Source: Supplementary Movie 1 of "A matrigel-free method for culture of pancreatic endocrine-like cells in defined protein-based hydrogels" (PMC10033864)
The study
The authors make recombinant protein hydrogels carrying a fibronectin-derived or laminin alpha 3-derived cell-binding sequence, and test them as defined 3D culture materials for pancreatic cells dissociated from young (8-day-old) C57BL/6J mice.

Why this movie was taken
It is the no-gel condition, for comparison with films of cells in the two hydrogels. Dissociated pancreatic cells are in liquid DMEM-F12 with EGF and nicotinamide, without Matrigel, methylcellulose or protein hydrogel. Single panel, wide-field transmitted light, no fluorescent marker; any colour or darkness is not a label. One image every 10 min for about 17 h (103 frames; printed clock runs from 0 to 17:00:00), played at 5 frames per second. Red scale bar 100 µm. Black bands above and below are not part of the image.

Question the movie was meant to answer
How do the positions and grouping of the cells compare over about 17 h in medium without a gel-forming agent?

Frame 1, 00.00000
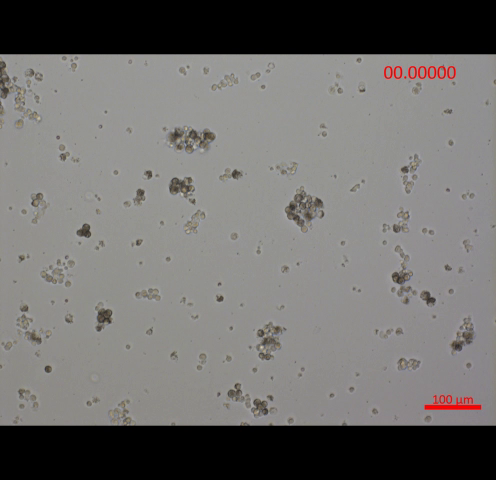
Enzymatic dissociation has broken the young mouse pancreas into single cells and small fragments. At postnatal day 8 the organ contains acinar, ductal, endocrine and stromal cells, plus blood cells, but without markers these cannot be told apart here. In tissue, E-cadherin joins pancreatic epithelial cells to one another and keeps the exocrine tissue intact after birth (PMC6128895), while integrins anchor them to laminin-rich basement membrane. Dissociation disrupts both. In liquid medium, EGF and nicotinamide can support survival and growth, but no gel supplies a defined integrin ligand or holds the cells in place. Cells are therefore free to sink, drift, meet and stick, and the film tests how far their positions and grouping change under those conditions.

At the start, the population is already partly grouped: rounded singles and doublets lie among loose chains and a few compact clusters, the longest about 85 µm. Individual cells, mostly around 8–15 µm, keep distinct round outlines even inside clusters, so they touch without having compacted into a smooth epithelium. None is clearly spread. These groups are probably undigested fragments or cells that re-stuck while settling. The darker, grainy cells may be granule-rich acinar cells, overlapping cells or dying ones, and the smallest particles probably include debris and blood cells.

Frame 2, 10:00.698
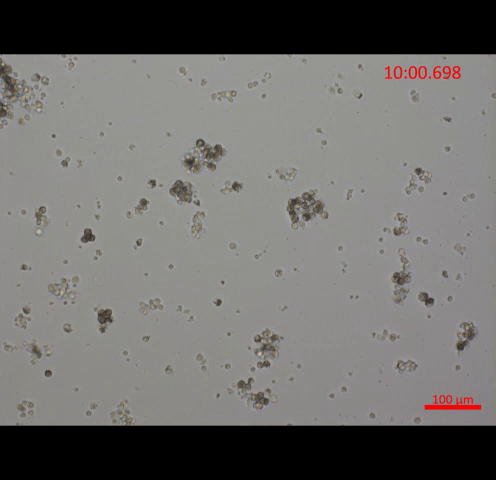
Over ten minutes the cells reorganise locally but do not gather into larger aggregates. The elongated upper cluster has moved roughly 40 µm and folded into a broader, still loose group, while its neighbour has rounded up and drawn its outlying cells into a tighter clump. A scattered pale group at lower left has also closed up, its cells now touching. In other dissociated epithelia, cells rebuild surface cadherins after digestion and actomyosin then pulls contacts tight, but ten minutes is short for that, so passive rolling and re-sticking of cells that still carry adhesive surfaces is likelier.

Grouping is not uniformly tighter: one pale chain has loosened into subgroups, and the largest compact cluster keeps a similar size with its cells rearranged. Near the bottom, two dark-celled groups now touch. The dark three-cell group stays together as it shifts slightly, so its contacts hold. Most singles remain isolated and round, moving only modestly in differing directions. With no spread cells visible, weak currents or settling probably explain much of this movement better than crawling.

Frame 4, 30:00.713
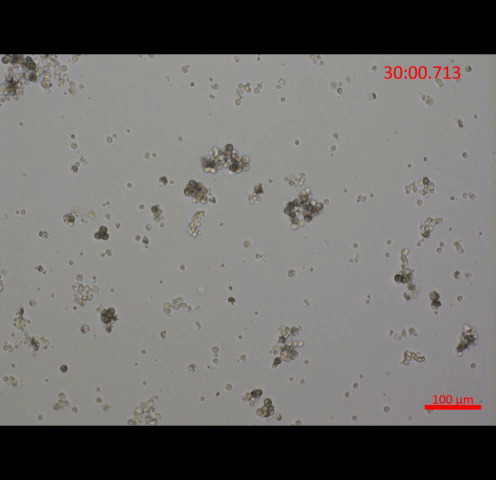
The suspended cells are mostly being carried, and contacts made in passing do not yet hold groups together. Over these 20 minutes many isolated cells and the three-cell group move roughly 20–30 µm in the same direction, mostly in the second ten minutes. Round cells moving together suggests flow in the medium, perhaps convection, rather than crawling. The largest compact cluster and the pale chain nearby barely shift, so stage drift alone does not explain it; they may be lightly stuck to the dish or lie in slower fluid.

Contacts differ in strength. The three-cell group travels intact, whereas the upper cluster spreads back into an elongated arch and the pale lower-left group loosens. Near the bottom, the two dark-celled groups that touched at ten minutes are strung apart at 20 minutes, with only pale cells between them, and separate at 30. Such reversals argue against lasting compaction so far.

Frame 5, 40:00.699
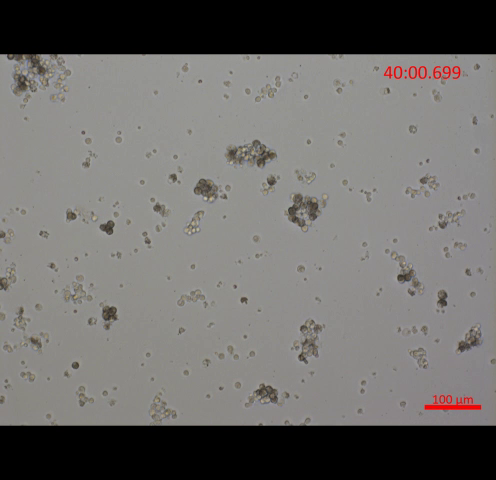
Flow still carries most of the loose cells, and it now seems to bring groups into contact. Isolated cells shift about 15–25 µm in one direction, as before, while the upper cluster travels about 45 µm. A clump may outpace single cells because it reaches higher above the dish, where fluid moves faster. The largest compact cluster and the pale chain nearby barely move, which strengthens the idea that some groups are held by the dish.

Near the bottom, the two dark-celled groups that touched and parted earlier come together again and now form one clump, so repeated meetings can give a union where a first contact failed, though overlap at different depths remains possible. The upper cluster also closes from an arch into a dense band. Its cells stay individually round, so rolling and re-sticking explain this better than epithelial compaction. The three-cell group turns but keeps its contacts, so it behaves as one unit, perhaps joined by junctions that survived digestion.

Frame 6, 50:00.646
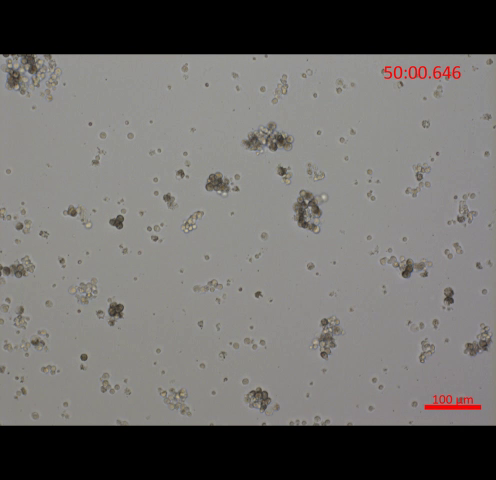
Flow continues to carry most of the loose cells, while contacts inside the groups act as hinges more than rigid joints. Isolated cells again shift about 15–30 µm in one shared direction, and the three-cell group travels with them intact. The upper cluster covers about 45 µm, but its compact neighbour only about 25 µm, and the large group at the upper left and the merged bottom clump shift slightly the other way. My idea that clumps outpace single cells because they reach higher therefore cannot be general; local eddies, tethering to the dish or active pulling could each contribute.

The largest cluster stays nearly in place but narrows and lengthens, with dark cells around a paler centre. On the right, a strand of cells folds without falling apart. The bottom clump stays joined and becomes rounder, supporting real contact over chance overlap. Because its cells remain individually round, adhesion with rolling is still likelier than epithelial compaction.

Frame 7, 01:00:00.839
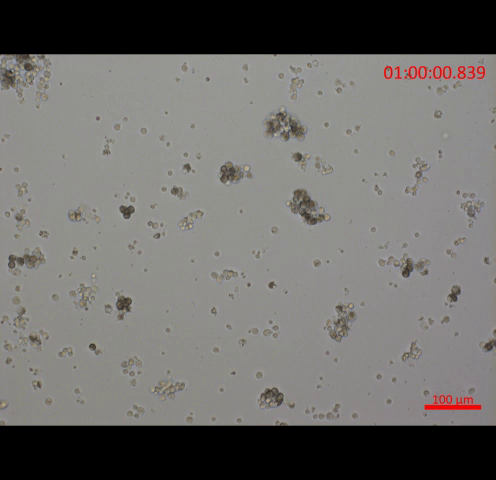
At one hour, cell-cell contacts let the groups change shape without coming apart, while flow still carries most of the loose cells. The largest cluster stays almost in place, but its dark cells have closed over the paler centre, leaving a slanted mass with a short tail. The upper cluster, carried about 35 µm, shortens from a ragged band into a rounder group. Cells in both remain separately rounded, so rolling over adhesive neighbours probably explains this, although active cortical pulling cannot be excluded.

Drift speed and attachment vary. Many singles move about 12–30 µm in the same direction as before, the three-cell group travels intact, and the compact neighbour covers about 30 µm with small cells now gathered along one side. The bottom clump, which had shifted the other way, now moves about 25 µm with the singles, so it is not firmly anchored. The nearby pale chain and several right-hand strands hardly move, which fits weak sticking to the dish. No cell has visibly spread.

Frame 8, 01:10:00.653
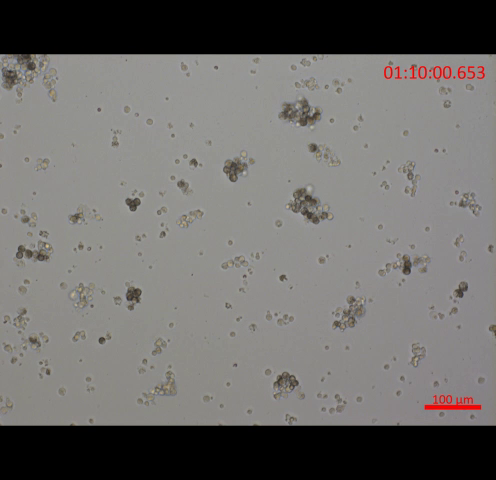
Uneven drift is now probably enlarging some groups, because moving cells catch up with slower ones. The dark cell below the upper cluster travels about 30 µm, roughly twice as far as the pale cells ahead of it, and the two now form one continuous strand. Near the bottom, a few drifting cells seem to have reached a nearly stationary pale group, which has changed from a band to a triangle. Chance meeting followed by sticking explains both without cells seeking each other, though neither contact is yet proven durable.

The compact neighbour moves only about 13 µm but turns, so its pale cells now lie above the dark ones, while the three-cell group again travels intact. The largest cluster stays in place and broadens; a blurred pale sphere appears at its upper edge, either a cell rolled to another height or a large bleb from a damaged cell. Its other cells remain round, so compaction is still not evident.

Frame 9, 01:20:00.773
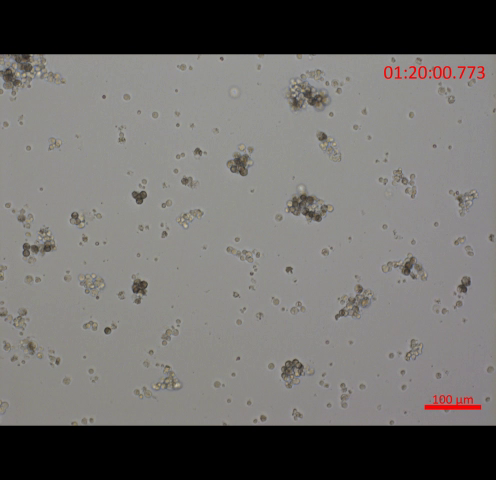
The new contacts mostly hold while flow keeps shifting and turning the groups, so adhesion seems strong enough to survive this drift. The dark cell that met the pale strand below the upper cluster stays attached as it moves about 28 µm, and the pale triangular group near the bottom keeps its shape. Singles and the three-cell group again travel roughly 15–25 µm together. The upper cluster covers about 35 µm, its compact neighbour only about 13 µm.

Contacts still pivot. The tail of the large upper-left group swings outward without detaching, and the largest cluster, nearly fixed, reopens around its paler centre, so last hour's closure was not lasting compaction. The pale lower-left group gathers into a flatter raft while drifting, which passive rolling could explain.

The blurred sphere on the largest cluster persists and moves along its edge, so it is probably attached. A raised cell or a bleb both remain possible. No cell has spread.

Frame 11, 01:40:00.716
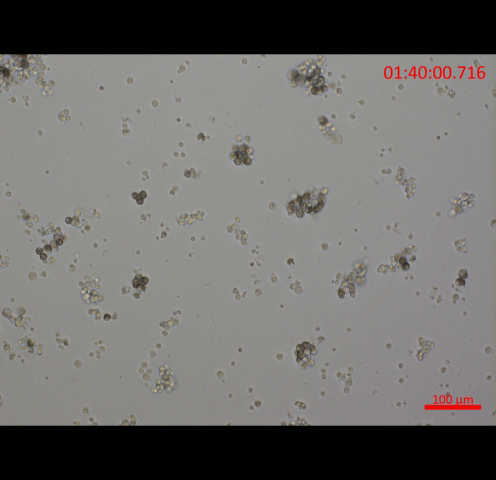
The carrying flow seems to be weakening or the cells are sticking more firmly, because movement per ten minutes has roughly halved for many groups. Over these 20 minutes the upper cluster travels about 30 µm, the strand below it about 28 µm and many singles only 10–25 µm. The three-cell group stays put without turning while nearby small cells still drift, so it has probably caught on the dish. Drift is still uneven: a small pale group at upper left covers about 55 µm.

Contacts keep pivoting. The dark cell and pale strand have now held together for 30 minutes, supporting real adhesion. The pale triangle folds into an upright heap almost in place, and the bottom clump opens into an arc of round cells as it moves about 40 µm. The largest cluster tilts but keeps its paler centre, and its blurred sphere now sits closer against the edge, still unidentified. No lasting merger, compaction or spreading is evident.

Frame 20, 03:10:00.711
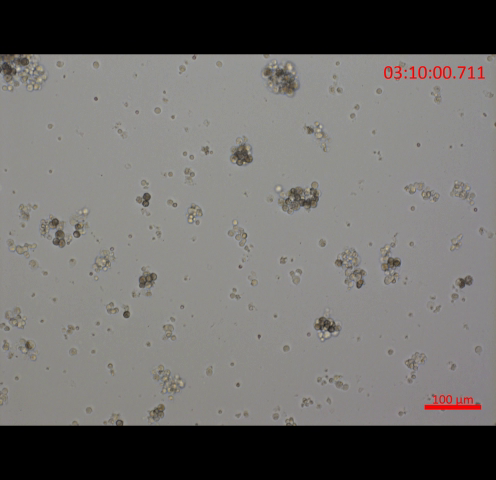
Between 1:40 and 3:10 the shared flow has largely faded, yet the groups keep folding and rolling, so forces from the cells themselves now look likelier than my earlier notes allowed. Singles that can be followed shift only about 5–25 µm in 90 minutes, and the compact neighbour stays put. The pale strand at far right nevertheless doubles up, turns and reopens, while a pale chain left of centre folds into a short clump. Cells may be pulling on neighbours through cadherin-linked actomyosin, though residual currents could also turn raised groups.

Groups travel in differing directions: the upper cluster covers about 45 µm one way, the bottom clump about 60 µm another. Both end rounder, but the upper cluster changed shape repeatedly and rounded only in the last ten minutes, so compaction is unproven. Left of centre, two dark-celled groups draw close and may touch; right of centre, two groups approach but stay separate.

In the three-cell group one dark cell gradually turns pale while staying in focus beside two that remain dark. It is probably losing its dense contents, by granule loss or slow damage, rather than changing height. Cells remain round, and none has spread.

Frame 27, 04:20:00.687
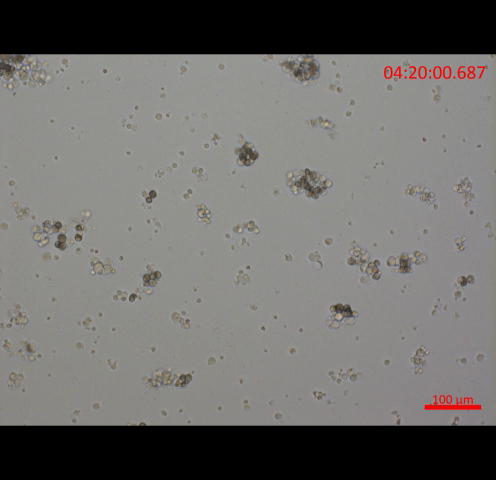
Groups are now joining end to end, and forces made by the cells probably contribute, because some groups travel much farther than the loose cells around them. Near the bottom, a small dark-celled group moves about 60 µm and swings against the pale group above it. They touch by 4:00 and remain one row at 4:20, while most singles shift only about 5–20 µm in varied directions. At far left, a pale chain also appears to have been drawn into its dark-celled neighbour. Unseen protrusions pulling between groups or on the dish could do this, though local eddies remain possible.

Proximity alone does not ensure joining: the two groups right of centre narrow their gap as one turns sideways, yet stay apart, and the two dark-celled groups at left remain distinct. The largest cluster moves about 30 µm, turns and reopens around paler cells; its blurred sphere is no longer recognisable at the edge. Outlines remain round, so cells are adhering without evident compaction or spreading.

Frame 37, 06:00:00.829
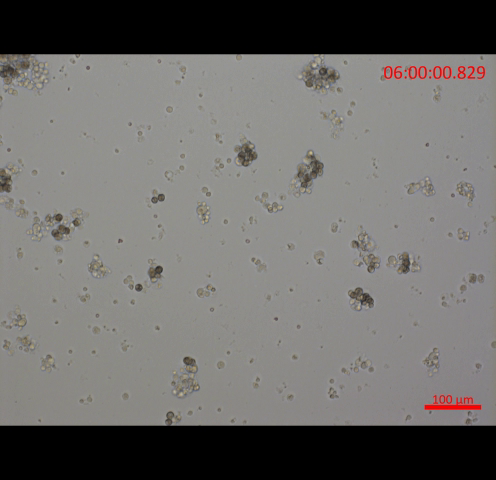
Adhesion now looks selective or chancy: one recent union survives a large turn, while another contact fails. Near the bottom, the row formed by two groups tilts and, by 5:10, stands upright with its dark cells still attached to the pale mass, so that junction has held for about two hours. The two groups right of centre touch at about 4:50 but are apart again by 5:10. Perhaps their contact was too brief, or lay between cells with few matching cadherins; overlap at different heights is also possible.

The large dark-and-pale cluster above centre turns from crosswise to upright, its pale cells trailing below. Below the pair that parted, a dark-capped group moves about 40 µm while tightening over its pale cells. Trackable singles shift roughly 10–30 µm, so cell-made pulling remains plausible but is not separable from eddies. The far-right pale strand bunches, then reopens.

Near centre, a clear sphere about 17 µm wide beside a grainy cell shrinks after 5:20 to about 10 µm and looks darker inside. It is probably a bleb on a damaged cell that has partly collapsed. Outlines of other cells stay round, without evident compaction or spreading.

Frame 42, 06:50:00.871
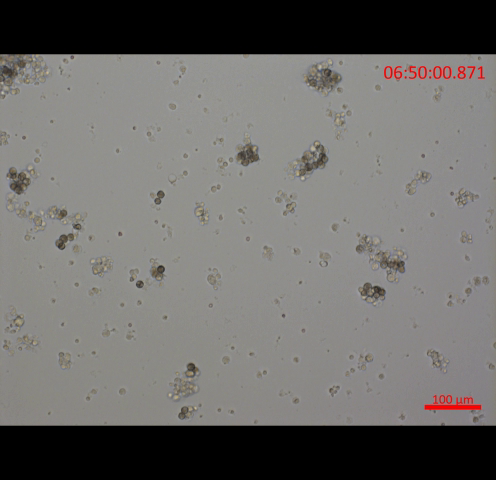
Adhesion now unites the two groups right of centre that earlier touched and parted, so their first failure probably reflected too brief or too small a contact, not incompatible cells. The dark-centred group turns and moves about 20 µm toward the pale chain, meets it by 6:30, and the two form one continuous mass through 6:50. Meanwhile the dark-capped group just below moves about 20 µm the other way. Opposite motion over so short a distance fits pulling between groups better than uniform flow, though small eddies and overlap in depth remain possible, and 20 minutes does not prove permanence.

Other contacts loosen: at far left, a dark-celled piece swings out from its pale neighbours, which stretch into a ragged chain. A compact dark-celled group that has come in from the field edge now lies beside the other end of that chain. Near the bottom, the upright row stays joined as a small dark group approaches without clearly touching.

The shrunken sphere beside the grainy cell clears and swells again to about 14 µm, which fits a bleb taking up fluid on a damaged cell. Other cells remain round, without visible spreading or compaction.

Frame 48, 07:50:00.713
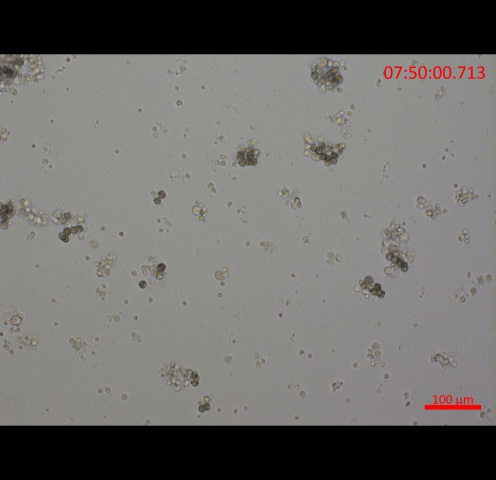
Adhesion is now assembling longer aggregates at the far left, probably through pulling between the groups themselves. A small dark-celled group moves about 15 µm to the dark cell at the end of the neighbouring chain, touches it by about 7:20 and stays in contact through 7:50. The larger dark group meanwhile travels about 60 µm toward the pale cells, which gather between the two dark-celled ends. Nearby dark singles and doublets shift only about 5 µm, so a uniform current cannot explain this; local eddies remain possible.

The union right of centre has now held for about 80 minutes while turning upright, which supports real adhesion, yet the dark-capped group just below stays separate. The bottom row swings from upright to crosswise, mostly by 7:20, without losing its dark cells. Contacts evidently bear turning but still let cells rearrange: the pale raft left of centre loosens. Cells remain round, without evident compaction or spreading.

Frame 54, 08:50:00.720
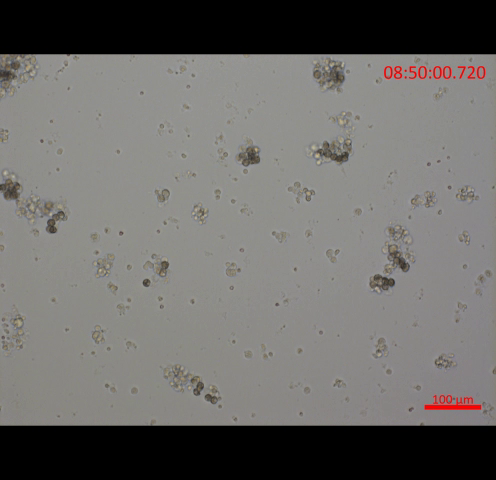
Adhesion and probable pulling continue to build the far-left aggregate, while a few cells are probably dying elsewhere. The pale chain there first parts at about 8:00, then closes its gap by 8:30. Its edge group of dark cells moves about 40 µm, and the dark row at its other end swings from crosswise to upright without detaching. Nearby dark cells shift only slightly, so pulling within the chain remains likelier than shared flow.

Near the bottom, the small dark group moves about 20 µm and now seems to touch the larger row, though this contact is new. The union right of centre has held for over two hours; the dark-capped group turns and approaches it without clearly joining.

In the three-cell group at left, whose first cell had already paled to a small remnant, the two remaining dark cells grow grainier and lighter from about 8:10, and between 8:40 and 8:50 the larger one abruptly turns pale. It keeps a sharp outline beside its partner, so membrane rupture with loss of dense contents is likelier than a change of height. Other dark cells stay dark, and cells show no evident compaction or spreading.

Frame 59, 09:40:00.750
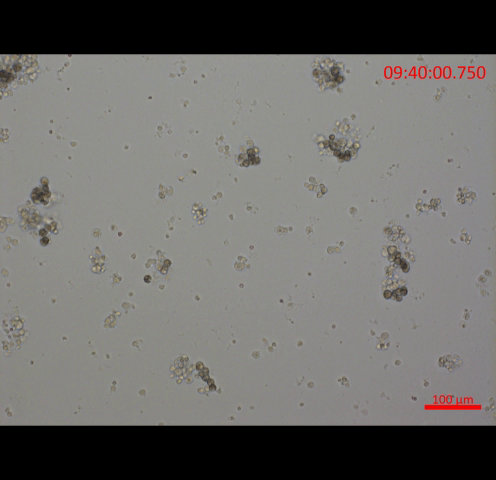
Adhesion is now joining several neighbouring groups, and the far-left aggregate is shortening as it folds. Its dark edge group moves about 55 µm, swinging the aggregate from oblique to nearly upright as the pale cells between its dark ends bunch together. The dark single cell nearby shifts only about 8 µm, so pulling within the aggregate is still likelier than uniform flow. Pale cells beside the edge group blur as it turns, suggesting that it rolls in depth too.

Right of centre, the dark-capped group turns its pale side toward the union above, mostly after 9:30, and now appears joined to it. The large cluster above centre also meets the small pale group above it. Both contacts are too new to call durable.

At the bottom, the small dark group does join the row: they fold into one mass by 9:00, then the dark cells line up in a chain, barely touching their pale neighbours. Contacts thus form and loosen within the same aggregate.

The cell that paled at 8:50 swells slightly to about 16 µm by 9:00 and is only a faint ghost by 9:30, which supports rupture. Intact cells remain round, without evident compaction or spreading.

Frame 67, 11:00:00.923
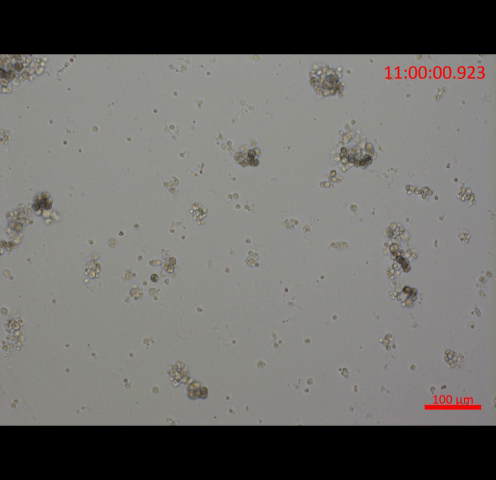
Adhesion is rearranging cells within groups more than it is adding new ones, and some linear contacts shorten into clumps. Near the bottom, the dark cells hold their chain until 10:20, bunch together by 10:30, and by 11:00 form a compact knot still joined to the pale cells. So abrupt a change could be cortical contraction acting through cell contacts, or simply the chain folding.

At far left, the lower dark cells first clump, then travel about 65 µm outward with the pale cells, leaving the dark edge group barely in contact. The large cluster above centre shifts about 35 µm and keeps its pale neighbour, while the small group below draws up close to it. A nearby single moves only about 5 µm, so local forces or eddies still fit better than uniform flow.

The dark-capped group turns over, bringing its dark cells uppermost, and a gap opens above it, so the join I reported at 9:40 was not durable. No clear spreading or epithelial compaction is visible.

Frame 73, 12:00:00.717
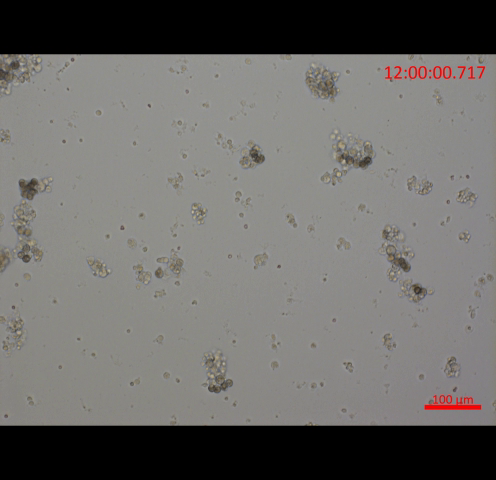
Adhesion still behaves as a flexible linkage: groups fold, open and swing while staying connected. The bottom aggregate travels about 50 µm with its dark and pale parts joined, but its dark knot reopens into a short row of round cells between about 11:40 and 12:00, so the knot I described at 11:00 was a reversible fold rather than lasting contraction.

At far left, the lower dark cells reverse their outward swing and come back about 40 µm by 11:50, straightening the aggregate into an upright chain whose dark edge group keeps only a narrow contact. Cell-made pulling remains possible, but such reversals also fit eddies turning a hinged chain.

Smaller pale groups also rearrange. Two left of centre appear to join in the last ten minutes, and the far-right strand folds into a clump. The dark-capped group turns again near the union above without clearly rejoining it. Most outlines remain round, with no evident spreading.

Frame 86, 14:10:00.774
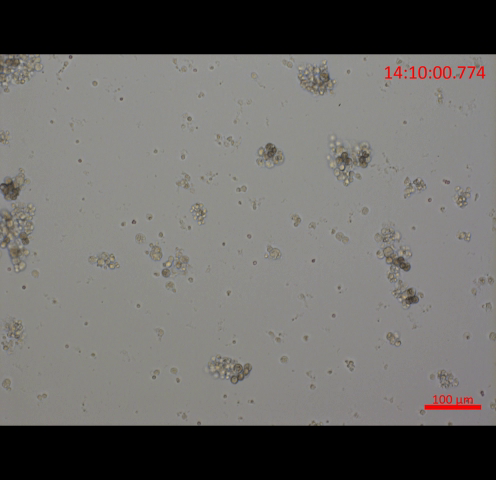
Adhesion is thickening the far-left chain into a broad aggregate. A group at the field edge meets the chain's lower end by 12:20, and by about 12:40–13:00 their cells pack into one wide mass, which changes little by 14:10. Folding and pulling through cell contacts could both produce this. The dark edge group remains barely in contact, if at all.

The bottom aggregate swings from upright to crosswise, mostly between 12:40 and 13:30, carrying its dark cells to one end; that union has now held about ten hours. Beneath the large cluster above centre, the small pale group becomes attached by about 13:50. The cluster keeps its width, but its dark row now reads as two patches, mainly because a cell between them has paled.

Left of centre, the two pale groups that met at 12:00 stay joined and tighten from about 50 to 25 µm long, the clearest local compaction so far, though stacking in depth could mimic it. Their link to another group through a dark cell lasts only around 13:00.

Near the far-right group, a small cell appears to crawl. From 13:00 it stretches to about 12 µm, rounds to about 8 µm and stretches again, covering up to 20 µm in ten minutes while neighbours stay put. Such amoeboid changes are known from leukocytes such as neutrophils (PMC9038224); its identity here is a guess. Epithelial cells show no evident spreading.

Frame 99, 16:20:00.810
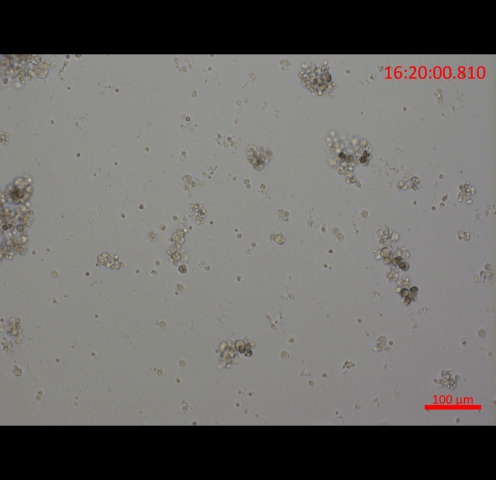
Repeated contacts now convert into broader unions, so adhesion still builds loose aggregates late in the film. At far left, the broad mass opens outward as an oblique chain around 15:20, contradicting my view that it had settled, then draws back by 15:40. Another pale group at the field edge meets its lower end at about 15:30 and becomes part of it. By 16:20 the pale cells also meet the dark edge group across a wide front, though overlap in depth could exaggerate that contact. Left of centre, the tightened pale group meets its neighbour by 15:20, and the two remain an upright chain with a dark cell at its lower end. Cadherin adhesion could stabilise such meetings, with pulling or eddies supplying motion.

The large cluster above centre keeps its two dark patches, while the pale cells gained below stretch into a tail. The bottom aggregate turns and moves about 35 µm without parting, so its union has lasted about twelve hours. The dark-capped group keeps its pale side beside the union above, with probable contact, while its dark cells loosen into distinct spheres.

The small crawling cell passes round the edge of the far-right group by 15:40, moving about 15 µm per ten minutes at its fastest here. Epithelial spreading is still not evident.

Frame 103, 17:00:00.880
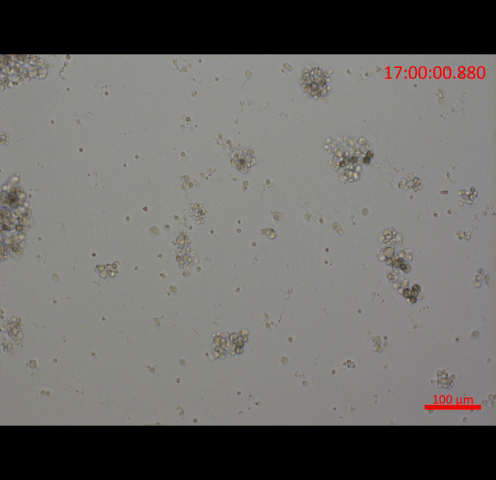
Adhesion ends the film as it has worked throughout, holding loose aggregates together while their cells keep changing places. The large cluster above centre shortens: its trailing pale cells hang as a narrow tail until 16:40, then pack beneath the dark cells by 16:50. Rolling or pulling through contacts could do this. The far-left aggregate stays joined, and the dark-capped group holds its pale contact with the union above as its dark cells regroup, so that probable join looks firmer.

Left of centre, the chain's dark end cell has probably ruptured. It turns pale while still sharply outlined between 16:40 and 16:50, and only a faint remnant lies there at 17:00, so the loss reflects the cell's fate more than a failed contact. A small cluster moves about 30 µm toward a pale group while nearby singles shift only a few micrometres, again favouring local forces or eddies.

Over 17 hours without gel, cells joined some neighbouring groups, yet many singles remain. Most cells are still distinct and round, with no evident epithelial spreading and little compaction, though one film cannot show whether missing matrix is the cause.

